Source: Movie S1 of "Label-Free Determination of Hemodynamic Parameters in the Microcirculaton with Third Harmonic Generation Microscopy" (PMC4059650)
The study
The authors test third harmonic generation (THG) microscopy, a label-free multi-photon scanning method, for observing blood flow in living animals (mouse cremaster muscle, mouse ear, Xenopus tadpoles).

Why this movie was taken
It shows a blood vessel in the surgically exposed cremaster muscle of an anaesthetised adult male C57BL/6 mouse, after injection of FITC-labelled 40 kDa dextran into the circulation. Gray is THG (1275 nm excitation, signal near 425 nm), which can arise from red blood cells and from vessel walls; a mirror below the tissue enhances it. Green is dextran fluorescence, a label for plasma. Each image is scanned line by line, so flowing red cells can appear as streaks. The same sequence plays twice: first THG alone, then THG with dextran overlaid. The printed clock reads 0 s in the first frame and 43 s in the last; it presumably restarts for the second showing. The scale bar length is not stated for the movie (the figure of this vessel uses 20 µm). Some frames are distorted by animal movement.

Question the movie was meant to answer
Where do the red blood cell tracks and the dextran lie relative to the vessel wall, and does this vary over time?

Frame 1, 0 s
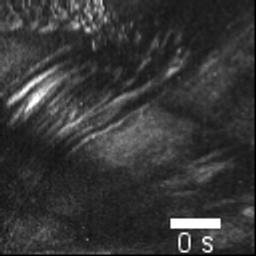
A small blood vessel crosses the exposed cremaster muscle, probably running obliquely between two sets of long, bright interfaces. In such vessels an endothelium with a sugar-rich glycocalyx lines the lumen, wrapped to a varying degree by smooth muscle or pericytes and connective tissue. Flowing red cells tend to migrate toward the axis, leaving a cell-poor plasma layer near the wall that lowers resistance to flow. The experiment asks where this red-cell column ends, and whether 40 kDa dextran, which travels in plasma, fills the space beyond it up to the wall.

THG arises at optical boundaries, so it can show red cells and wall without a label. Fine, broken oblique streaks lie between the bright lines, as expected of red cells moving during the line scan, so the vessel is probably perfused; one frame cannot give flow speed or direction. On one flank, two roughly parallel lines enclose a darker band, which could be the thickness of the wall or a cell-free layer next to it. On the opposite flank, the brightest bands might be wall, neighbouring fibres or slower cell tracks. Without the dextran signal, the luminal border remains unassigned, as does whether this is an arteriole or a venule.

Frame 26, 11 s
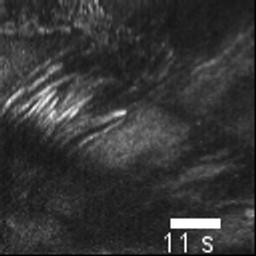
Red cells are passing through the lumen throughout this interval: the streaks between the two flanks are rearranged each time the vessel is scanned, while the muscle beside it stays broadly recognisable. The brightest bands on the flank I left unassigned at 0 s also break up and regroup, by 11 s into many short, separate streaks, so they are mostly red-cell tracks rather than wall or fibres.

The outermost thin lines on both flanks recur, though fainter and fragmented at 11 s, and are the better candidates for wall. On the flank bordering the muscle, the inner of the two parallel lines varies from a continuous edge to a short bright streak that stops abruptly, so it probably marks passing cells. The dark gap outside it narrows and reopens without a trend. That fits a fluctuating plasma layer plus glycocalyx, as individual cells travel nearer to or farther from the endothelium, but animal movement could also shift it. The dextran has still to test this.

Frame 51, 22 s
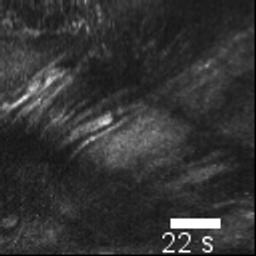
The red-cell column keeps changing its reach toward the wall, and the gap now varies clearly on the flank away from the bright muscle patch. There, a thin outer line recurs. Red-cell tracks run close inside it at 12 s and reach it or nearly so at 16 s. They leave a wide dark gap at 18 and 20 s, then crowd against it again by 22 s, when the line is hard to separate from them. At 20 s bright tracks are also crowded against the opposite wall, so the column may shift sideways as well as thin out.

On the muscle side, the outer line stays beside the steady tissue patch while streaks inside it approach and withdraw, which strengthens its assignment as wall and makes whole-tissue movement an insufficient explanation. Uneven cell supply from upstream and collisions between cells probably drive these excursions, though slight focus shifts could contribute. The thick, blunt streak at 22 s may be a slower cell or several together. Whether plasma fills the gaps remains untested.

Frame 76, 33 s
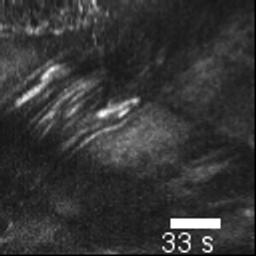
The red-cell column thins and refills while the lumen beside the muscle patch stays within about 3% of its starting width, so the changing gaps there reflect how cells are distributed rather than constriction or dilation. The far wall and the tissue outside it have together moved inward by about 5% of the lumen width since 0 s, and the opposite wall slightly outward. That drift is too slow to explain gaps that change from one scan to the next. Tracks are dense on the far flank at 25 and 27 s. For a single scan at 29 s only a few well-separated tracks remain, and a dark gap lies inside both wall lines at once; the scans just before and after are full of tracks. Fewer cells may have arrived during that scan, though fast cells could also have left only faint streaks. At 31 s tracks crowd the muscle-side wall while the far gap stays open; at 33 s a thick track narrows the far gap instead.

Short, thick tracks recur near the walls, notably at 27 and 33 s. Slow cells in the marginal flow could produce them, as could several cells together. The far wall line kinks at 25 and 27 s, probably from animal movement during scanning, so those gap widths are less trustworthy. The straighter far wall at 29 s gives a firmer reading, though only dextran can show whether plasma fills the gaps.

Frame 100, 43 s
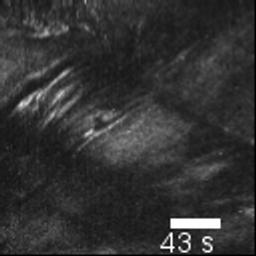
The red cells keep redistributing across a lumen that, beside the muscle patch, keeps nearly the same width, and 43 s of THG show no lasting trend in the gap at either wall. On the far flank, tracks crowd the wall line at 34 s, leave a wide gap at 36 s, spread as fine tracks close to it at 38 s, and leave a clear gap again by 43 s. The jagged break at 40 s is probably animal movement, so I would not measure that one. On the muscle side, a thin gap persists at 38 and 40 s, but at 43 s a bright track meets the wall at one end while a dark space remains farther along, so the gap also varies along the wall.

At 41 s the brightest tracks lie near both walls around a dim centre. Fast axial cells may leave only faint streaks, so a dim centre need not hold fewer cells. The elongated outline at 34 s may be the surfaces of a slower cell. Beyond the muscle patch, the wall line and the tracks beside it have blurred and faded since 0 s while the patch itself stays sharp, so that stretch of vessel has probably drifted out of its sharpest plane.

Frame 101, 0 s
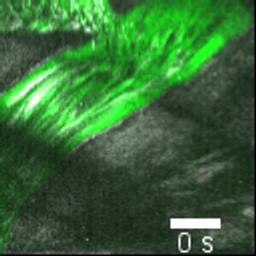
The overlay replays the opening moment, so the vessel itself has not changed; the dextran now shows where its plasma lies. On the muscle side, a bright dextran band fills the dark gap between the inner red-cell tracks and the thin outer THG line. That gap is therefore mainly marginal plasma, not wall thickness as I allowed at first, and the outer line is better supported as wall. The layer is uneven: it dims and narrows partway along, where cells probably travel nearer the wall. A narrow dextran rim also borders the far wall, outside bright tracks.

Within the column, dark streaks alternate with dextran, as expected if red cells exclude it and displace plasma. Dextran also reveals a second channel meeting this one around a dark tissue wedge, so this is a junction. Streams meeting or dividing there could make cell distribution asymmetric, but flow direction remains unknown. At the other end, where the bright tracks stop abruptly along a straight oblique edge, faint dextran continues between the same walls. The vessel therefore runs on, probably shaded by tissue lying over it. A glycocalyx thinner than the blurred dextran edge cannot be excluded.

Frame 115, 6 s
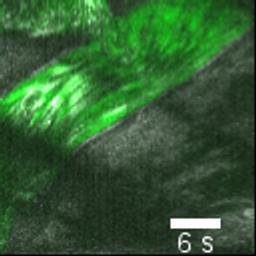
Red cells repeatedly invade the marginal plasma layer and leave it again, and dextran refills the space within about a scan or two. On the muscle side the broad plasma band of 0 s narrows; at 2 s a bright track swings against the wall and ends in a rounded outline, probably a slow or deforming cell. Plasma borders the wall again at 3 s, cells crowd it soon after, and a clear band reopens at 5 s. By 6 s only a short, blunt track interrupts it. Apart from brief bends, the outer THG line here holds its place and dextran keeps meeting it, which supports cell position as the cause of the changing gap.

On the far flank at 6 s, a ring surrounds a core that excludes dextran: probably one slow cell, red or white. Behind the tissue wedge, a dim region keeps its place from scan to scan and lines up with a dark band crossing the muscle outside the wall. Shadow from overlying tissue is therefore more likely than packed red cells. Beyond the junction the visible lumen is already about 5% narrower than at 0 s and its tracks are fainter, so the focal plane may be shifting there. I see no growing dextran leak into the tissue.

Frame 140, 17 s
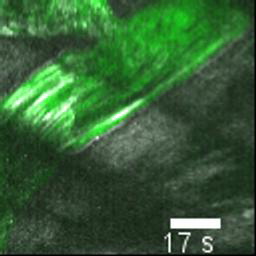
Red cells keep shifting toward and away from both walls, and plasma occupies the space they vacate. On the far flank, dextran forms a broad, nearly track-free band late in the 7 s scans. Cells crowd into it by 11 s, the band reopens at 13 s, and by 17 s bright tracks again lie close to the wall. On the muscle side, wide plasma pockets at 9 and 15 s are separated by tracks approaching the wall at 11 s. Both plasma layers can be open together, as around 13 s, so the column does not simply swing from side to side.

Ringed or looped outlines follow the 6 s ring in each of the next three scans, at different places, and none remains by 8 s. Several slow cells probably passed in succession, with no sign of firm adhesion. At 17 s one long track runs parallel to the muscle-side wall, with a thin dextran layer outside it and a dark band inside. Such layering fits laminar flow, with little mixing between neighbouring streams. The wall bends at 13 s and curls at one end at 17 s; these bends recur about every 1.8 s, as breathing might cause, so local gap widths there are uncertain. Beyond the junction the visible lumen is now about 11% narrower than at 0 s, while beside the muscle patch it has barely changed.

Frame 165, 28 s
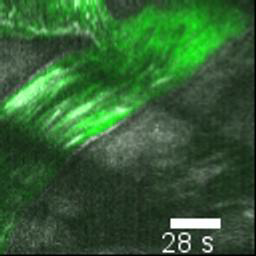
Red cells continue to exchange places with plasma at both walls, with no lasting trend in either layer. On the far flank, fine tracks fill the lumen at 20 s inside a dextran layer. Bright, compact signals reach the wall at 22 s, a broad plasma band reopens by 24 s, and a wide, smooth track occupies much of it at 26 and 28 s. That track carries THG and dextran together, so cells and plasma probably overlap within the focal depth or during the scan.

On the muscle side, a plasma pocket recurs beside the same stretch of wall, though cells enter it at 22 s and curved tracks narrow it at 26 s. By 28 s dextran is broad there and also in the segment beyond the wedge, with a dimmer stretch between. The dim stretch behind the wedge keeps its place and depth while tracks change, as a fixed shadow would, so it says little about cell packing. Beyond the junction the visible lumen is about 15% narrower than at 0 s, its wall edge is softer and its tracks are faint. A focal plane moving away from the mid-level of that segment would do this; constriction there is possible but less likely, since the edge would then stay sharp.

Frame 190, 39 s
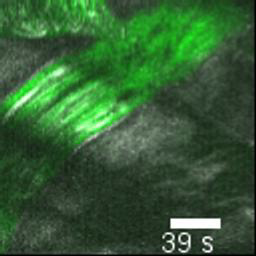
Plasma keeps a layer at both walls through most of this interval, while red cells change from scan to scan how much of it they occupy. On the muscle side, a thin dextran band at 29 s widens on the next scan. Cells crowd the wall at 31 s and plasma broadens again one scan later. A long track then runs inside a narrow plasma layer at 35 s, and by 39 s irregular, looped tracks lie close to the wall, probably slow or deforming cells. On the far flank, bright tracks approach the wall at 35 and 37 s, but at 39 s one slender track has a clear plasma band outside it. The two layers therefore still vary independently, while the walls beside the muscle patch stay about equally far apart.

The dim zone behind the wedge remains in the same place and just as dim relative to the lumen around it, which again favours a shadow. Beyond the junction the visible lumen is now about 20% narrower than at 0 s and its edge is blurred, so I would not read cell-to-wall distances there. Dextran shows no growing leak into the muscle, so the wall appears to retain it over this period.

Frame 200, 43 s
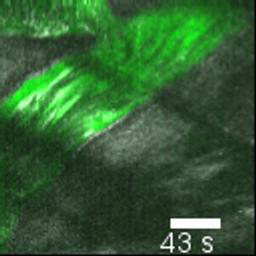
Red cells again enter and vacate the plasma layers at both walls, and the movie ends with plasma beside each. On the far flank, irregular tracks reach close to the wall at 40 s. Plasma reopens within about a scan, then bright tracks crowd in at 41 s. By 43 s a broad dextran band separates them from the wall. That is the same gap I saw without dextran at 43 s, now shown to be plasma. On the muscle side, a blunt track at 41 s and a slender one at 42 s leave only a thin plasma layer. At 43 s dextran fills a pocket along part of the wall, while a bright track still approaches it at one end. The wall bends at 40 and 42 s, probably from animal movement.

Overall, beside the muscle patch the lumen width changes by only about 3%, while the red-cell border is rearranged at every scan, independently at the two walls and without a clear trend. Uneven cell supply and collisions probably drive this. Beyond the junction the visible lumen ends about 20% narrower, more likely because the plane left its mid-level than because the vessel constricted. Dextran shows no growing leak. It reaches half brightness about 2-4% of the lumen width inside the THG wall line, within the blur of its edge, so a thin glycocalyx remains unresolved.

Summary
Red cells travel as a column through a cremaster vessel and leave plasma beside its walls. In other microvessels, cells drift toward the axis and this plasma layer lowers flow resistance [PMC5864934]. In the THG showing, thin outer lines persisted, drifting only slowly, while tracks inside them were replaced at every scan. Tracks were sparse for one scan at 29 s and thick near both walls at 33 s, and a wide far-flank gap was open at 43 s. The dextran overlay showed that the dark gaps were mainly plasma. Plasma filled a broad muscle-side band at 0 s, cells invaded it by 2 s, and plasma returned at 3 s. It then reopened and narrowed at both walls until 43 s. Beside the muscle patch the lumen width changed by only about 3%, so cell distribution, not calibre, set the gaps there. Uneven upstream supply, collisions and streams meeting or dividing at the junction probably drove this. Dextran showed no growing leak. Vessel type and flow direction remain unknown.

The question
Red-cell tracks lie inside the thin THG wall lines, usually separated from them by a layer of variable thickness. Dextran fills that layer up to, or nearly up to, the wall, and also lies between tracks; its half-brightness edge falls about 2-4% of the lumen width inside the wall line. The clearest frames are the muscle side at 0 and 28 s and the far flank at 43 s in the overlay.

The border varies over time. Tracks reach or nearly reach the wall at 2, 11 and 22 s and withdraw at 3, 13 and 24 s, without a clear trend. One scan does not predict the next, so the border rearranges within about 0.4 s. The movie answers clearly in qualitative terms, but only partly in quantity: scans sample fast cells, movement bends some walls, the scale is unstated, and a thin glycocalyx cannot be resolved.

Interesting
The plasma layers at the two walls vary independently: for a scan at 31 s only the far gap was wide, whereas both were open near 13 s, and across all scans the two gaps are uncorrelated. In arterioles, shifting position, motion and shape of the outermost red cells make this layer fluctuate randomly [PMC4621848], which fits. I am fairly sure of the pattern but not the cause; fast line scans across each branch, with flow direction, would test it.

Beyond the junction the visible lumen narrowed steadily by about 20% while its edge and tracks blurred. A focal plane leaving that segment's mid-level explains this better than constriction, but only a depth stack or a refocused repeat would decide.

Dextran stays dim behind the tissue wedge in the same place throughout. The dim band lines up with a dark band in the muscle and runs roughly parallel to the edge where the bright tracks stop, past which faint dextran continues. Shadow from overlying tissue is therefore likelier than packed cells.

Ringed or looped outlines appeared in four successive scans at 6 and 7 s, and blunt tracks recurred near the walls. These may be slow red cells or passing leukocytes; confidence is low. Leukocyte labelling and faster imaging would identify them.

